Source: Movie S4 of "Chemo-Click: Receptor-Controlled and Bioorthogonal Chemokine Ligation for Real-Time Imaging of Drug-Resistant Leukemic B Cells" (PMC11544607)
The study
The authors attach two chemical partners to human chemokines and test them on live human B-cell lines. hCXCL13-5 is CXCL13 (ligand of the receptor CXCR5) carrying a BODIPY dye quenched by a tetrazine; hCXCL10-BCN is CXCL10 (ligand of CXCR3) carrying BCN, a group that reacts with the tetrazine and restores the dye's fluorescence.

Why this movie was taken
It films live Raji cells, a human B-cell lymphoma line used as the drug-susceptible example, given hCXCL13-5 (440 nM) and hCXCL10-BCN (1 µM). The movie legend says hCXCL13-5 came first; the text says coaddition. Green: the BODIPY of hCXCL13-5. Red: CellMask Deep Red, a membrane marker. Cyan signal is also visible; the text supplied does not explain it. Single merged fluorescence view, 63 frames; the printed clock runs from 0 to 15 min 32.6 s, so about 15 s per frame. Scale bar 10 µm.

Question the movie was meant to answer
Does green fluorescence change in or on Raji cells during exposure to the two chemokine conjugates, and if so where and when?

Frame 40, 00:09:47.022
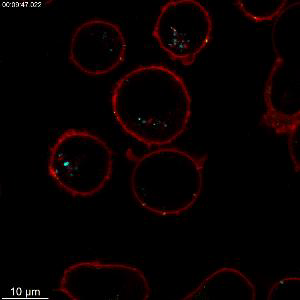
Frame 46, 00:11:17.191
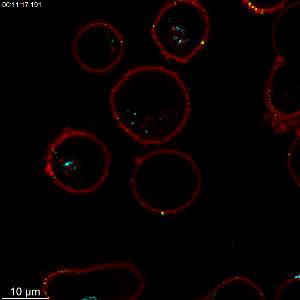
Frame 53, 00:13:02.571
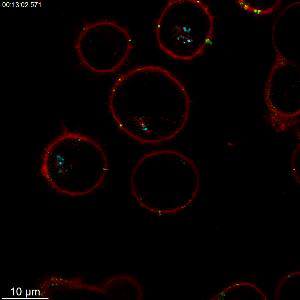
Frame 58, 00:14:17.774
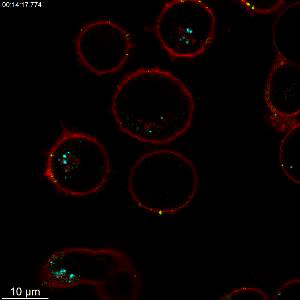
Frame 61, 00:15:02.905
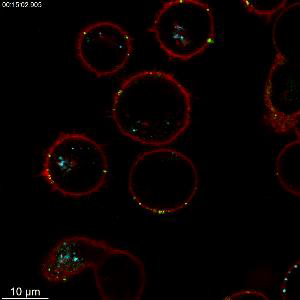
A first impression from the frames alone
One BODIPY spot stays at the same membrane site for about 6 min without entering the cell. Seen: a point at the lowest part of the central cell's rim is present by about 9:31, strengthens by 11:17, becomes a radial streak and dims near 13:02. It is bright again at the same place from 13:47 to 15:32, with a short row of spots beside it. Known: free receptors diffuse over a lymphocyte surface, and active chemokine receptors are often internalised within minutes. Inference: a near-fixed spot suggests an immobilised cluster, a microvillus base or tip, a stalled endocytic pit, or an aggregate stuck to the cell or the substrate.

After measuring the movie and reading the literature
Chemokine dye spot stays on cell's rim
On one filmed lymphoma cell, a glowing spot of labelled chemokine appears after about nine and a half minutes and stays at nearly the same place on the cell's rim for the remaining six minutes while growing brighter; what holds it there was not tested.

Chemokine receptors usually carry their ligand into the cell within minutes. Here one spot of activated chemokine dye stays at the rim of one Raji cell. The tests that would say why, such as a surface wash, heparinase, a single-chemokine movie or a receptor label, do not exist for this material, and one test I could run went against my first reading.

The spot itself is real. It is absent through frame 37, faint at 39 and present from 40 to 63. Relative to the fitted outline it wanders with an SD of 0.27 µm and a range of 0.81 µm in 5.75 minutes. Its site is lit in 22 of 24 frames, while about 1% of rim positions are as bright until frame 58, so serial replacement is unlikely. The streak and dip near 13:02 are measurable. Of 14 long tracks 8 dimmed then and 6 did not, so no single focus loss explains the dip.

Two supports failed. The spot seemed to lie outside the membrane by 1.3 pixels, but the bare rim gives 0.75 by the same method. It seemed to move with the cell, but that correlation vanishes on detrending. Outside, in the membrane and just beneath it therefore remain open.

Persistence is not unique, nor is it the rule: 15 of 227 tracks in this movie last two minutes or more, and 11 of those 15 brighten. One spot in the WSU-NHL movie lasts from frame 22 to 63 and protrudes, as does one on another Raji cell, both judged by eye.

My best guess, at about even odds, is a retained surface deposit. CXCL10-BCN was given first and spun down, and CXCL13-5 was added during filming. CXCL10 carrying the dye makes rim lumps on WSU-NHL cells once BCN is added. CXCL13 can bind heparan sulfate without CXCR5. Against this, dual-labelled Raji brighten only slightly in flow, and WSU-NHL lumps could be receptor patches. An anchored receptor cluster (about 25%) and a stalled pit (about 13%) remain alive.

The paper prints this spot in Figures 4d and S21 without comment. Slow receptor clusters and surface-held chemokines are known kinds. What is left is the residence time of one spot. The first reader's observation holds, apart from 'without entering', which is shown only as no visible inward movement. The listed causes, including an immobilised cluster, remain untested.

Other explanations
1. Anchored receptor cluster or microvillus patch, about 25%. For: D about 0.001 µm²/s or less against about 0.02 (resting) and 0.0088 (CXCL12-stimulated) for CXCR4; transient radial streak; CXCR5 present on Raji. Against: no receptor label; little CXCR3 on Raji; 2 comparable spots form protruding lumps.
2. Stalled endocytic pit or vesicle just under the membrane, about 13%. For: CXCR5 internalises by clathrin; the offset control no longer excludes it. Against: brightens for 6 min without moving inward.
3. Different spots passing through one site, about 5%. Against: continuous in frames 46-63 while occupancy elsewhere is low.
4. Particle fixed to the coverslip, about 5%. For: detrended motion does not follow the cell (r = -0.36). Against: spot and cell have similar slow drift; plane appears mid-cell (inference).
5. LysoTracker or video artefact, about 2%. Against: green in cyan-free panels; green above blue from frame 45 on.

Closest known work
Nearest: PMC11544607 (source, opened), which prints the same spot at two times. Left as new: only the measured residence and wander of 1 spot.
PMC5666081 (opened, passages): CXCL13 binds cell-surface heparan sulfate without CXCR5; flow cytometry, no spots or residence times.
PMC5303277 (opened, passages): chemokines including CXCL11 cross-link heparan sulfate, slowing FRAP; artificial films.
PMC11383527 (opened, passages): CXCL12-induced, largely immobile CXCR4 nanoclusters; other receptor, 10 Hz TIRF.
PMC12859505 (opened, passages): CXCL13-driven CXCR5 internalisation via clathrin, HEK293, bulk BRET.
PMC3904831 (abstract only): labelled chemokines for imaging.
Searches 20-22, 24-26, 31, 32, 38, 39 showed no paper on persistent CXCL13/CXCL10 surface spots; they cover titles and abstracts only.

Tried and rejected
Outward offset as proof of an extracellular spot: rejected by the no-spot control. Drift correlation as proof that the spot rides with the cell: rejected after detrending. Movie-wide focus loss for the dip at 53-55: only 8 of 14 tracks dimmed, so a local plane change is possible but unproven. Rim offsets for the other 14 long tracks use hand-set cell centres and range from -2.4 to +3.7 px (medians), so they are not used to say in or out; some drift inward (one topR track, -3.2 to -4.9) and cell names are approximate. Green-minus-blue maximum caught neighbours. Kymographs: fits stuck for several cells, used only qualitatively. S3 tracker (252 long tracks) mixes rim with internal spots and is not a count. Global registration cannot separate stage drift from cell drift.

